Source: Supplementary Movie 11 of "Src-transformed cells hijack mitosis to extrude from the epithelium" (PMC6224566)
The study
The authors express the oncogene vSrc, or modulators of pathways it may act on, in scattered cells of the enveloping layer (EVL), the simple squamous epithelium covering the early zebrafish embryo, and film live embryos by confocal microscopy from about the tailbud stage.

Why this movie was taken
It tests a combination of factors without vSrc: Cherry-Wee1 and CA-Cdc25 (to hold cells at G2/M), a p120-catenin mutant (EE, phosphomimetic, in the text; the construct list says FF), active aPKC (aPKC-delN) and the apoptosis inhibitor XIAP. Expression is mosaic and tamoxifen-induced. It is a single-panel xz cross-section, the companion to the xy Movie 10. The solid green object is a computed Imaris surface segmenting a GFP-positive cell, not raw fluorescence. The paper does not explain the red and dark signals; red may be Cherry-Wee1. The printed clock (h:min:s) runs from 0:00:00 to 2:28:24 over 24 frames, about 6.5 min apart if evenly spaced. Scale bar 10 µm.

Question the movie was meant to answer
What happens over time to the shape and position of an EVL cell carrying this combination, seen from the side?

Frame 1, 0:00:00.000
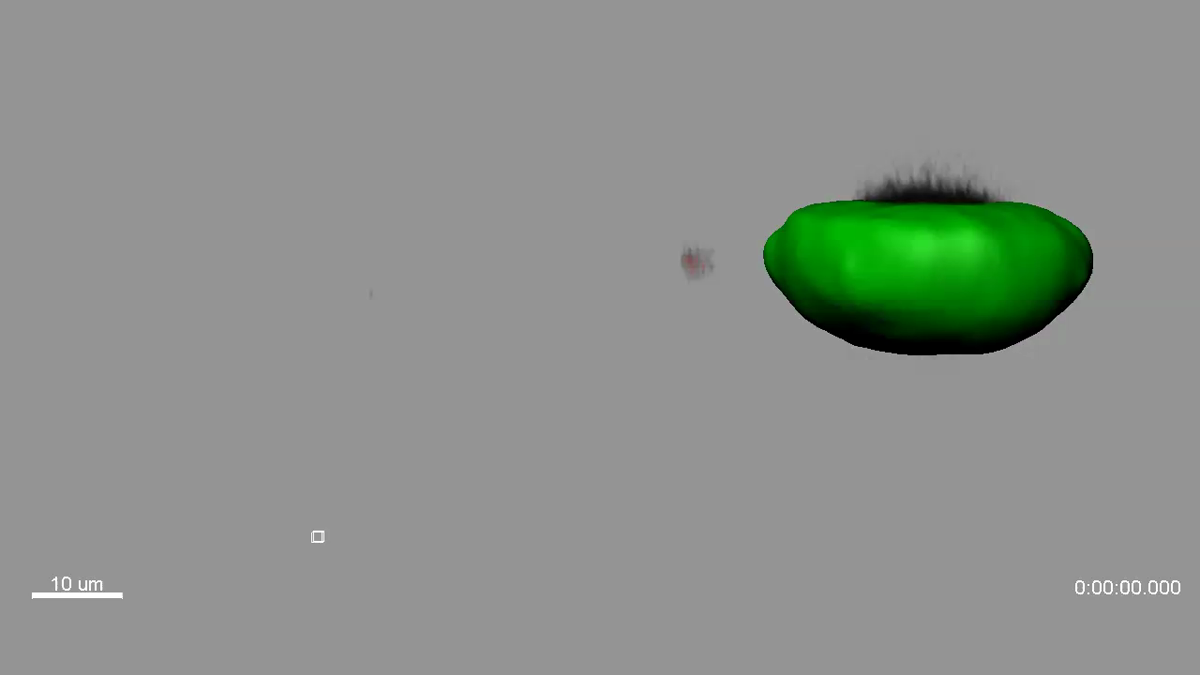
The enveloping layer is a one-cell-thick squamous sheet that seals the early zebrafish embryo. Its cells normally lie flat, held to their neighbours by cadherin junctions that p120-catenin stabilises, with aPKC defining the apical domain and actomyosin balancing tension across the sheet. The cell followed here is a mosaic cell given, without vSrc, a set of modulators meant to substitute for the oncogene. Wee1 and Cdc25 pull Cdk1 in opposite directions, Wee1 inhibiting and Cdc25 activating it, and the authors use the pair to hold the cell at G2/M. Mutant p120 should alter adhesion, active aPKC should disturb polarity, and XIAP should block caspases so that any exit from the sheet need not depend on apoptosis. The test is whether these together suffice to make the cell round up and leave the epithelium.

At the start the cell is still wider than tall, roughly 36 by 17 µm, with one broad flat face and a bulging opposite face. If apical is up, as is likely but not shown, it keeps a wide apical surface while its body bulges basally, thicker than a typical squamous cell, perhaps from G2/M arrest. The dark signal over the flat face is probably Cherry-Wee1 in the nucleus, where Wee1 inhibits Cdk1 (PMC5377395): in the face-on companion movie this cell has a single Cherry-filled nucleus about 15 µm across. The segmented surface hides junctions and neighbours, so its attachment cannot be judged.

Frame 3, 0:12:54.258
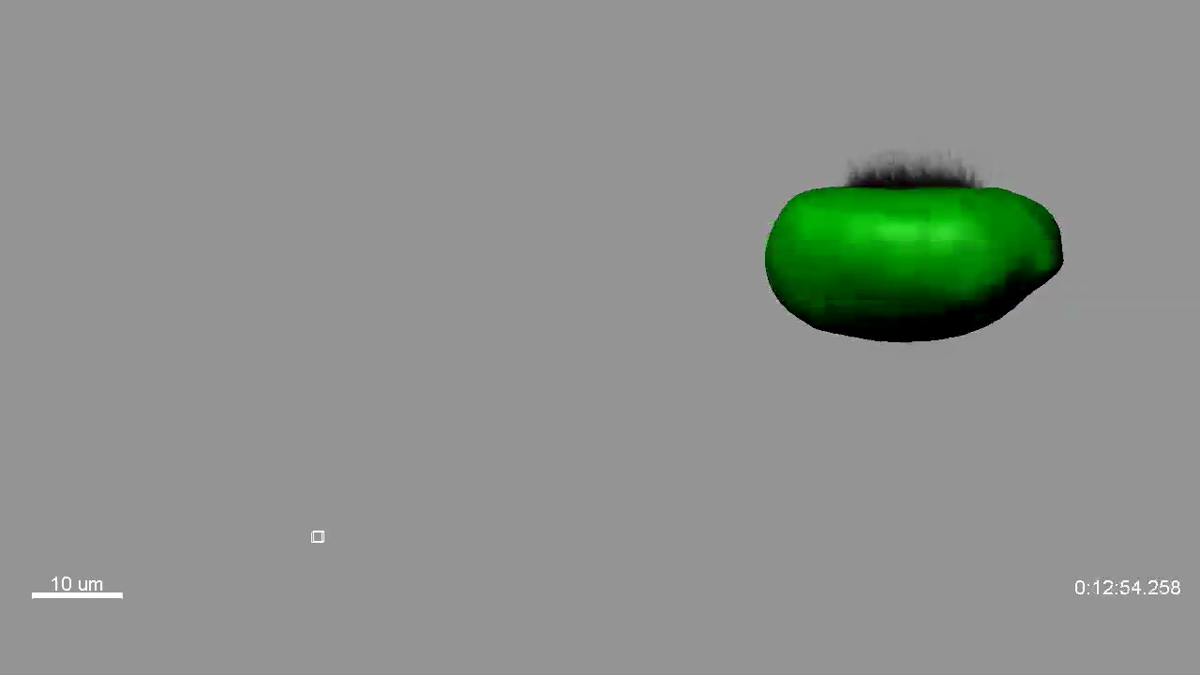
The cell is changing its outline within the sheet rather than rounding up. In this section it stays about 36 to 37 µm wide for the first six minutes, then shortens to about 33 µm by 0:12:54, while its height remains near 17 µm. The face-on companion movie shows that it widens slightly in the perpendicular direction, so the area it covers does not shrink. One side has lost its tapered edge and become blunt. The other still narrows to a short shoulder near the presumed apical side, perhaps a margin still held by a neighbour.

A squamous cell could be reshaped in this way by uneven pull from its neighbours, by uneven cortical tension or by weakened adhesion at one margin; neither tension nor junctions are shown here. In other cells, entry into mitosis stiffens the cortex and loosens attachments, but that would draw in all margins and thicken the cell, which has not happened yet.

The cell has not extruded: its flat face persists, and both faces rise only 1 to 2 µm together, which could be embryo drift.

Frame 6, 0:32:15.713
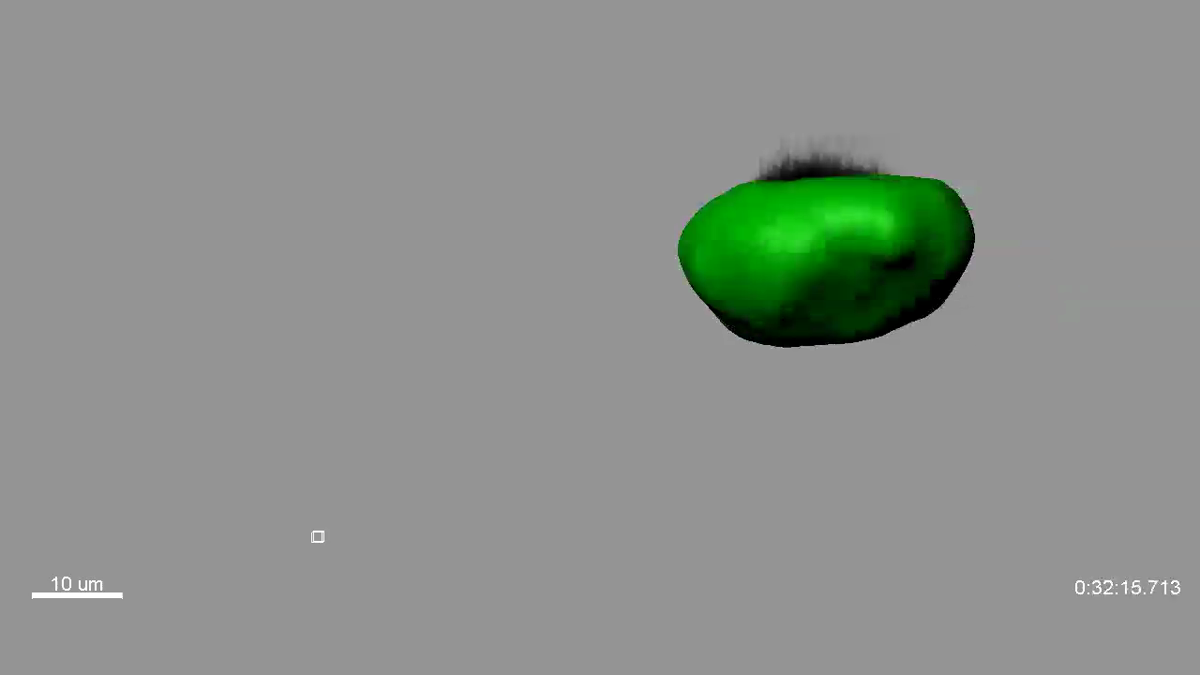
The cell is getting slightly thicker without narrowing further, so rounding continues slowly and the cell is still in the sheet as far as can be judged. Its height rises from about 17 to 19 µm while its width stays at 32 to 34 µm. The basal side deepens a little, and the presumed apical face stays broad and flat.

The tapered shoulder has rounded off by 0:19:21, so if a neighbour was holding that margin, the hold was brief. At 0:25:48 a hollow forms in the cell's flank and the basal face becomes lobed. By 0:32:15 the basal outline has smoothed, but the hollow remains. Uneven cortical contraction or pressure from a neighbour could explain this, as could a segmentation gap. No division is visible.

The cell also shifts about 10 µm sideways, faster toward the end, and the dark apical signal moves with it. Without visible neighbours, migration cannot be separated from movement of the sheet or embryo drift.

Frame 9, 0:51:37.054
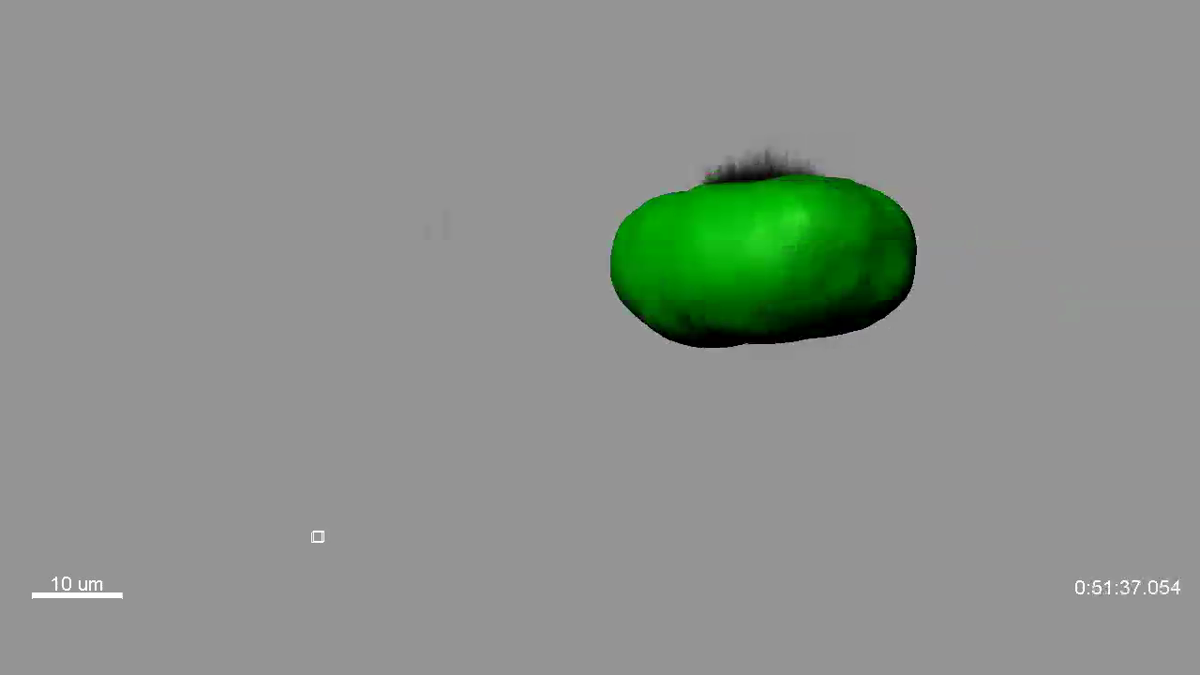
The cell has stalled short of rounding up: its outline is smoother, but it is no closer to a sphere and shows no clear sign of leaving the sheet. Its height holds near 19 µm while its width dips to about 31.5 µm, then returns to about 34 µm, so the earlier slow thickening has not continued.

Its surface is still being remodelled. The flank hollow becomes shallower and then fills, one lateral margin briefly sharpens into a corner, and a small lateral bump at 0:45:09 is gone by 0:51:37. The cell then has blunt, rounded ends and a fuller capsule shape. Shifting cortical tension or changing pressure from neighbours could do this, but each feature is brief enough to be a segmentation artefact.

The cell and the dark apical signal move together another 7 µm or so sideways at a steady pace, with almost no vertical change. That fits carriage within a moving sheet, or drift, better than extrusion.

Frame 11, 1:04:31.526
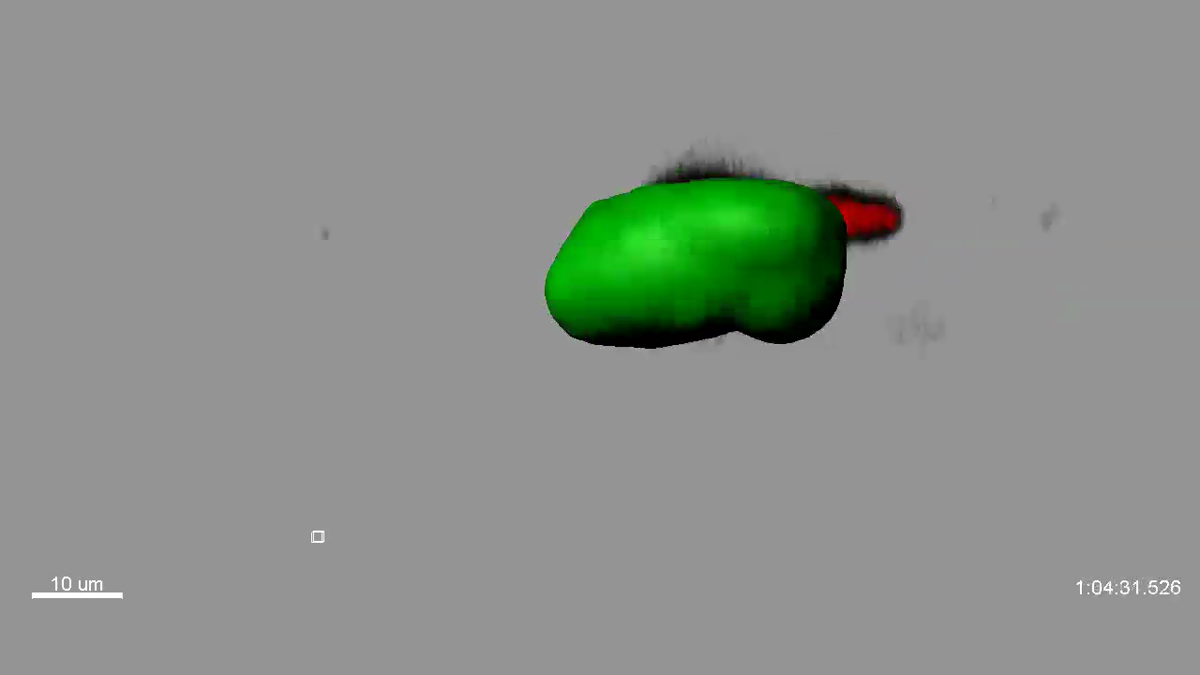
The cell is still in place and still wider than tall, but its body is becoming asymmetric. It keeps a capsule form through 0:58:04. By 1:04:31 one lateral side slopes outward toward the base, and a notch divides the basal face into two unequal lobes. Height stays near 19 µm and width at 32 to 34 µm. The notch could reflect local cortical contraction, pressure from below or uneven segmentation. One shallow cleft, like the lobes that smoothed out earlier, does not show cytokinesis; face-on the cell still has one rounded Cherry-filled nucleus.

A Cherry-positive structure, flat and about 5 µm thick, now appears beside the opposite flank near the presumed apical level. Face-on it is an angular patch of roughly 100 µm², and part of the ground it occupies was bare one frame earlier, so withdrawal of the cell's flank did not simply uncover it. It carries much more Cherry than GFP, the reverse of this cell's cytoplasm, so it is probably a piece of another mosaic cell, perhaps a thin neighbour, rather than a process of this one.

The cell shifts roughly 7 µm sideways, mostly in the second step, while its apical level barely changes, so there is still no extrusion.

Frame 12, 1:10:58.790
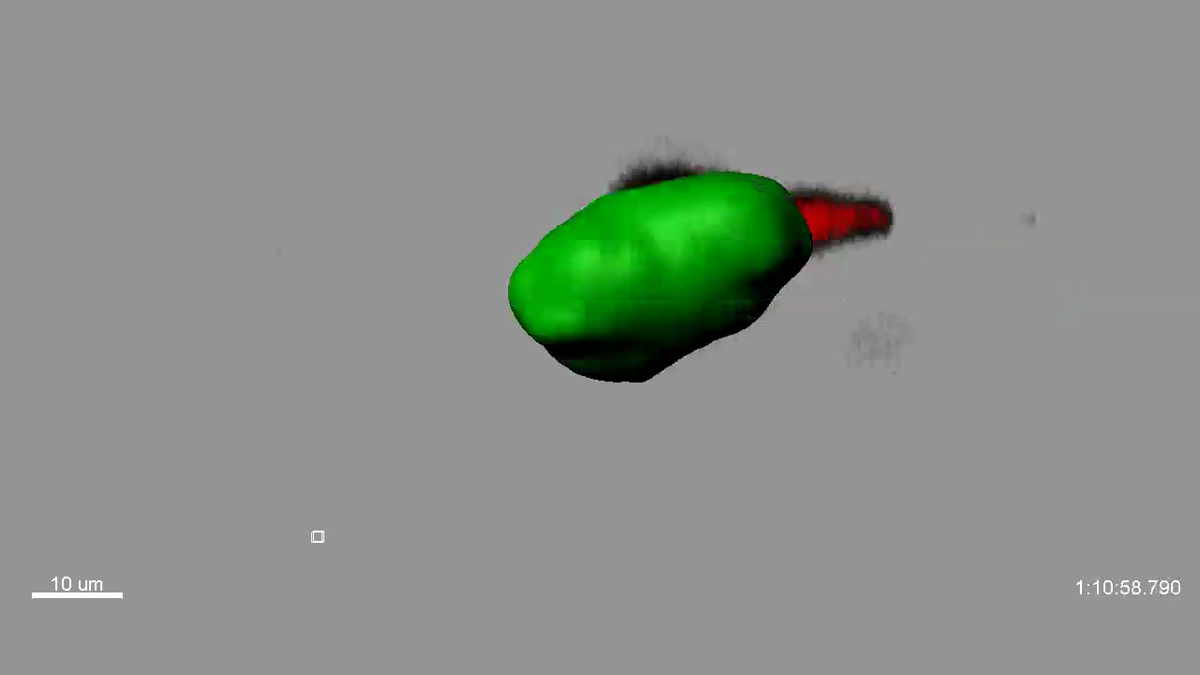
The cell has tilted and pushed one end basally, its largest shape change so far. It still spans about 33 µm, but its vertical extent rises from about 19 to 23 µm, mostly because the side away from the Cherry-positive structure now hangs about 4 µm deeper, while its apical level rises by under 1 µm. The basal notch is gone, so it was not a division furrow. Uneven attachment could explain this, one margin staying at sheet level while the other loosens or is pushed. The greater height therefore does not mean true rounding, and the cell has not left apically.

The structure's visible length grows to about 11 µm, but its far tip moves only about 1 µm while the cell's flank withdraws, so it is being exposed rather than extending. Face-on it is in fact shrinking, from an angular patch to a strip with roughly half the visible area, as a collapsing thin cell or fragment would. The cell and a faint patch beneath it both shift about 4 µm. That patch is the Cherry-labelled nucleus of a separate, faintly GFP-positive cell about 16 µm across, so the cell and at least one labelled neighbour are being carried together.

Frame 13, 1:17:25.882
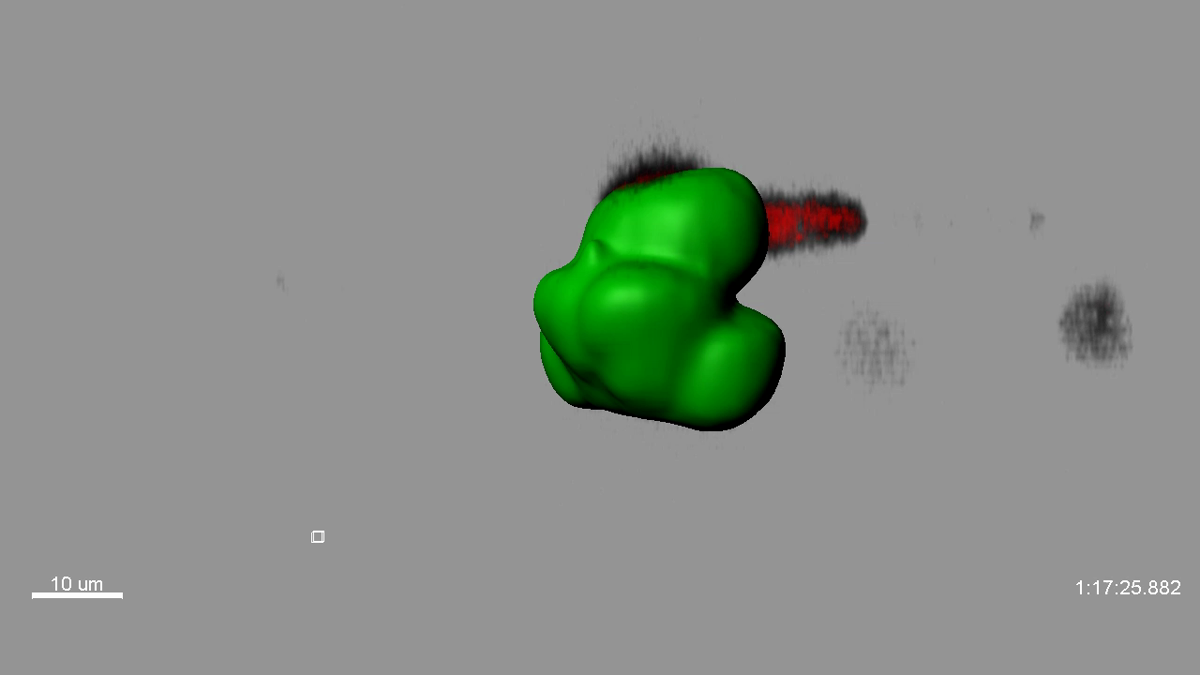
The cell abruptly contracts sideways and deepens, its strongest shift yet away from a squamous form. Its width falls from about 33 to 28 µm as its height rises from 23 to 29 µm, and it is now slightly taller than wide. Face-on it also shrinks, by about 15 per cent in area, so this is a real contraction rather than a turn. The presumed apical face stays level while the basal side drops about 5 µm, so the cell bulges inward rather than lifting out, if apical is up. Both flanks retract while the apical signal and faint basal patch barely move, which argues against drift.

The cell is not a smooth sphere: a narrower apical dome sits over several basal lobes, with a deep cleft on the side of the Cherry-positive structure. High cortical tension driving large blebs is the best explanation. Face-on the lobes belong to one GFP-positive cell with a single compact nucleus, now about 13 µm across, which makes division or a merged neighbour unlikely.

The Cherry-positive structure's tip retreats about 3 µm with that flank, so it may adhere to the cell. Farther away, at basal depth, a second patch appears; face-on it is a small GFP-bright body without a distinct nucleus, perhaps a fragment of another mosaic cell.

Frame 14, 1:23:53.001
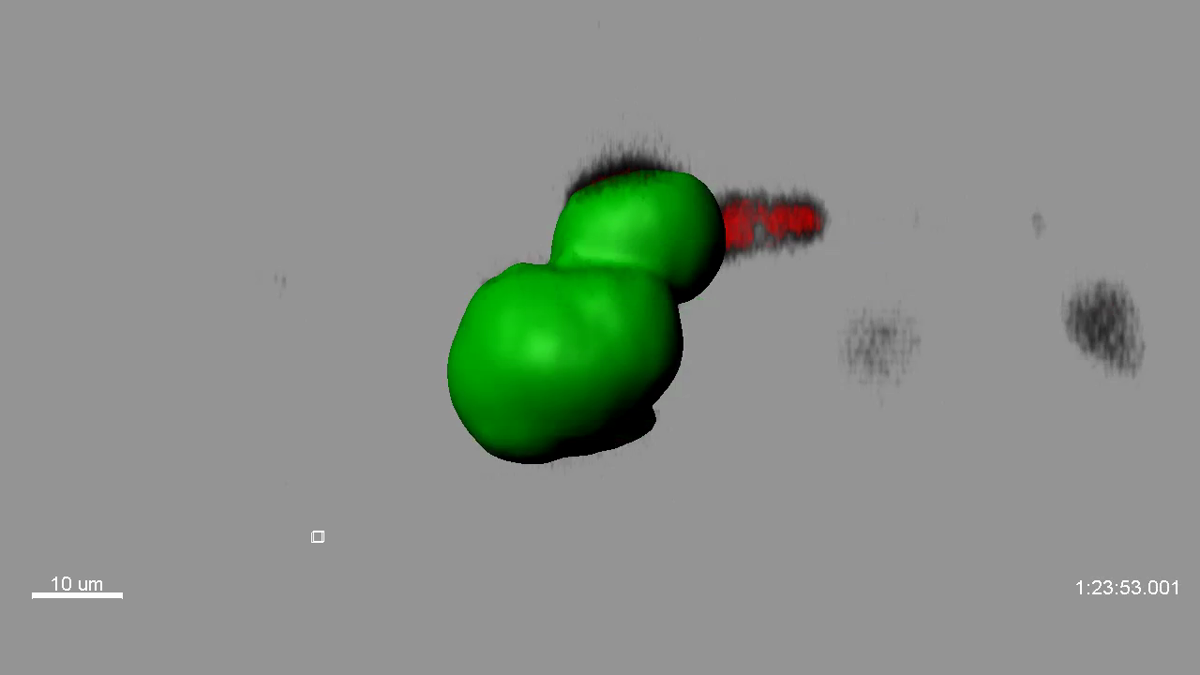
The cell now looks like two joined bodies, with most of its visible bulk below the presumed apical level. The basal lobes have given way to one smoother body about 26 by 22 µm, joined by a waist to a smaller apical dome about 19 µm wide. Total height grows from 29 to about 33 µm while the apical level holds, so the bulging is still inward, if apical is up. Face-on the only Cherry-filled nucleus lies in the dome and nearly fills it, while the basal body is cytoplasm without a Cherry-positive nucleus. Cytoplasm squeezed out into one large basal bleb, around a nucleus too big to follow, explains this best. Ordinary division would put a nucleus in each half, and no second GFP-bright cell was present beforehand to be included in the surface.

The basal body swings about 10 µm away from the Cherry-positive structure, twice the dome's shift, while the basal patches barely move. The structure keeps its length and follows the dome by about 4 µm, consistent with adhesion to it. Its scarcity of GFP argues against its being a process of this cell.

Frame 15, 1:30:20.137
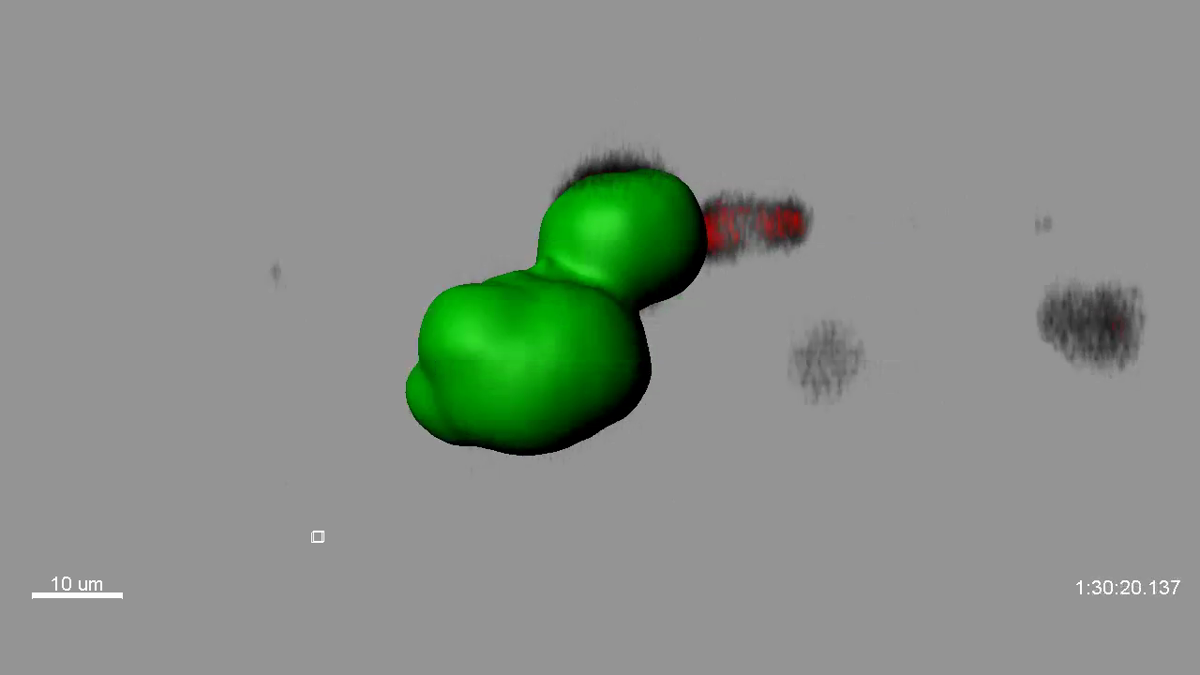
The cell keeps its two-body form and the waist tightens, so the earlier split was not a one-frame artefact. The neck narrows from about 15 to 12 µm as the apical dome becomes rounder. The dome still sits at the same level, and total height stays near 32 to 33 µm, so inward deepening has paused. A contracting cortical ring around the base of the basal bleb could explain the neck. Face-on the Cherry-filled nucleus is still confined to the dome, so the ring, if there is one, is cutting cytoplasm from the nucleus rather than dividing two nuclei. The nuclear Cherry is dimmer than before, and the cytoplasm has gained Cherry relative to GFP, so the nucleus may be leaking.

The basal body flattens to about 27 by 19 µm. Its ledge on the side of the Cherry-positive structure disappears while a small bulge appears at the opposite end, perhaps a new bleb. It moves about 4 µm, twice the dome's shift. The nearer patch moves 5 to 6 µm the same way, and face-on other faint labelled cells also travel that way. The basal body is therefore probably carried with the surrounding tissue, while the dome is being left behind. The Cherry-positive structure again follows the dome at unchanged length.

